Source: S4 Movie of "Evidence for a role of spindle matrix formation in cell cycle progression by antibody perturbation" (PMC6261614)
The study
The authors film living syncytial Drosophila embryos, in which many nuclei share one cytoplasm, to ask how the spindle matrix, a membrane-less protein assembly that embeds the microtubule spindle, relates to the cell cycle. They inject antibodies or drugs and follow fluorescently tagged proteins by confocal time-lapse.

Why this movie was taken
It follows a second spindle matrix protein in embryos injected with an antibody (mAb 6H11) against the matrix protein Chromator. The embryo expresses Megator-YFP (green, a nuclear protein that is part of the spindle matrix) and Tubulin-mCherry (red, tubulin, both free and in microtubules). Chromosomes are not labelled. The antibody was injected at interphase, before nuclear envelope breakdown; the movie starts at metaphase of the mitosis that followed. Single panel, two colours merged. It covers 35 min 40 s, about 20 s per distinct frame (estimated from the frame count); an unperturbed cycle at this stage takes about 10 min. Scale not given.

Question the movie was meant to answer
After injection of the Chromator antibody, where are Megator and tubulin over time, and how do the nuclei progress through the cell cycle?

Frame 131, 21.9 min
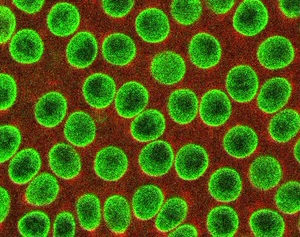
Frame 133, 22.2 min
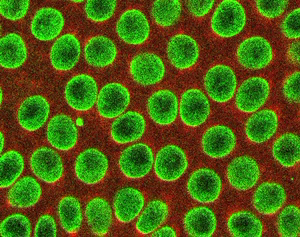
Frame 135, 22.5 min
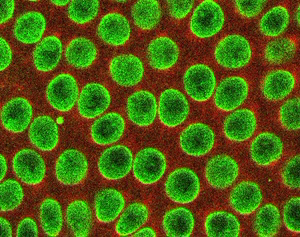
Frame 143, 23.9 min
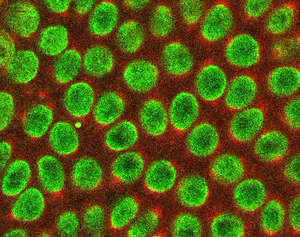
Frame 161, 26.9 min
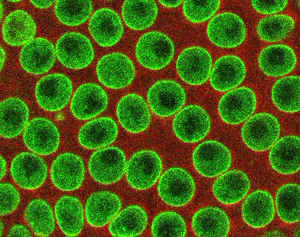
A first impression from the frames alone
Graded, partial barrier loss: some nuclei admit tubulin to about the cytoplasmic level, yet keep a Megator outline and build no spindle. Seen: from about 23.5 min, and clearly from 24.4 to 26.4 min, edge nuclei hold tubulin at about 70 to 110% of the cytoplasmic level, against about 40% in most others (earlier notes). Admission is highest nearest the edge, and these nuclei are wider than most neighbours. Sharp refocused outlines at 24.4 to 26.4 min argue against a grazing section. Established: in this syncytium the envelope normally opens near the poles and spindle assembly follows promptly. Inference: permeability may be uncoupled from spindle assembly, in an intermediate state between the arrested nuclei and a mitotic region outside the field. Tubulin entry without visible polymerisation bears directly on whether tubulin access is enough for matrix-dependent spindle assembly. Rupture or reduced pore selectivity could also explain it.

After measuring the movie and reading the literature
Border nuclei let tubulin in, then reclose
In fly embryos given an antibody that blocks nuclear division, some nuclei at the edge of the blocked zone let tubulin in for minutes without a visible spindle, and in a sister movie all five such nuclei that were followed later shut it out again.

What could not be tested comes first: antibody dose, envelope integrity, Cdk1 activity, and the fate of these nuclei in the main movie, which they leave by about frame 163.

A syncytial fly nucleus entering mitosis normally becomes leaky, takes in tubulin and builds a spindle almost at once. The paper says Chromator antibody stops nuclei before the leak. The first reader saw left-edge nuclei that seemed half way.

They are real. Two tracked edge nuclei held tubulin at 0.85-0.92 and 0.71-0.76 of the cytoplasm, and a third, cut by the frame, at about 1.2, while the field median stayed at 0.31-0.43. The signal survives refocusing and green bleed explains a third at most. Other nuclei that briefly looked similar were mostly grazing sections. The Megator outline is mixed: one nucleus has lost rim enrichment, as control nuclei do after opening, while the other keeps more of it.

S2 shows what this view lacks: spindles outside, closed nuclei inside, and a thin open row between them on both flanks. Two nuclei measured through time rose from 0.51 to 1.10 and 1.31, then fell to about 0.5 by 29 min; three more on the other flank fell from 0.8-1.2 to about 0.5. That is 5 of 5 followed, chosen by eye, in one embryo. One closed neighbour stayed at 0.44-0.54. One S11 nucleus fell from 1.27 to 0.60, but red rings around nuclei defeat automatic ratios there, so it is weaker support. In the GST control, median tubulin crosses the same range in about 20 s and spindles follow.

The best explanation is abortive entry: where the block is partial, a nucleus becomes permeable, makes no visible spindle, and closes as its surroundings leave mitosis. Opening, lack of a visible spindle and reclosing are seen in S2. The partial dose, the cell-cycle cause, and envelope opening rather than altered pores are inferred. Sparse microtubules are not excluded, and recovery is slow and stepped. For the main movie alone, slow ordinary entry remains possible at about one in four.

The paper describes arrested and normal nuclei only; its S3 Fig draws a single arrested state. Fig 1C shows yellowish border nuclei without comment and Fig 4B omits them. The nearest independent paper opened uses the same readout and finds spindle formation begun about 20 s after entry. Six searches found no reversible opening here, though the cyclin knockdown paper the authors cite was not read. What remains new is a small, counted, reversible class that qualifies the claim of arrest before breakdown.

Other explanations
1. Ordinary but slow breakdown, caught before a spindle. For: the course resembles the control and no fate is visible in this movie. Against: A plateaus about 2.7 min where the control takes about 20 s; 5 of 5 S2 border nuclei fall back instead. About 25% for this movie; rejected for those 5.
2. Focus or grazing section. For: focus dip at f143; non-edge nuclei at 0.6-0.8 behave so. Against: wide, sharp nuclei at 0.7-0.9 in f149-158; repeats in S2. About 5%.
3. Green-to-red bleed. Against: too small; equally green neighbours stay dark in red. About 3%. S11 red perinuclear rings make its absolute ratios unreliable.
4. Rupture, damage or altered pore selectivity. For: no envelope or size marker. Against rupture: both flanks of the S2 zone, timing with neighbouring mitosis, recovery. Rupture about 7%; altered pores cannot be told from envelope opening here.
5. Short or sparse microtubules present but unresolved. Not excluded; intermediate nuclei have peak red 1.31-1.40 against 1.75-1.80 in the spindle class and 1.03-1.08 in closed ones, but that class also contains fading spindles.

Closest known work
PMC6261614 (source; opened): same movies; describes only arrested and normally dividing nuclei. New here: a counted intermediate class that admits tubulin and then excludes it.
PMC4331435 (opened, excerpts): nearest independent paper. Same readout: mCherry-tubulin entry marks breakdown in cycle 11, with spindle formation begun about 20 s later; it also knocks down mitotic cyclins. No opening followed by reclosing in the excerpts read.
PMC7265243 (abstract excerpt only): in a non-fly system, breakdown is the final barrier needing a Cdk1/PP2A-B55 shift; same threshold idea, no resealing in the excerpt.
PMC8823707 (abstract excerpt only): barrier lost early in prophase in chicken cells.
PMC4114980 (abstract excerpt only): Chromator binds free tubulin; bears on enrichment, not on border nuclei.
Six searches run, open subset only; the cyclin triple-knockdown paper cited by the authors (their ref 13) was not found or read, and may contain a similar partial phenotype.

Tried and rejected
Automated tracking of S2/S11 swapped identities: it flagged 4 of 88 tracks in S2 and 1 of 132 in S11 as transient, some implausible; not used for or against.
Automated still-frame classes: usable for S2, failed in S11 (0 of 54, 0 of 49 and 0 of 52 called closed at f353, 387, 441).
Pixel variation of red as a spindle test: uninformative.
Chromator release in open border nuclei: withdrawn as a claim. N2 green variation falls only from 0.13 to 0.08, N1 reaches 0.16 while open, and the closed neighbour's also rises later.
Swelling as a special feature: withdrawn; border size was not measured against matched nuclei, and the paper reports 42% growth in arrested nuclei.
All bright-red nuclei at f137-145 as open: rejected, mostly focus.
S8 opened, not analysed.

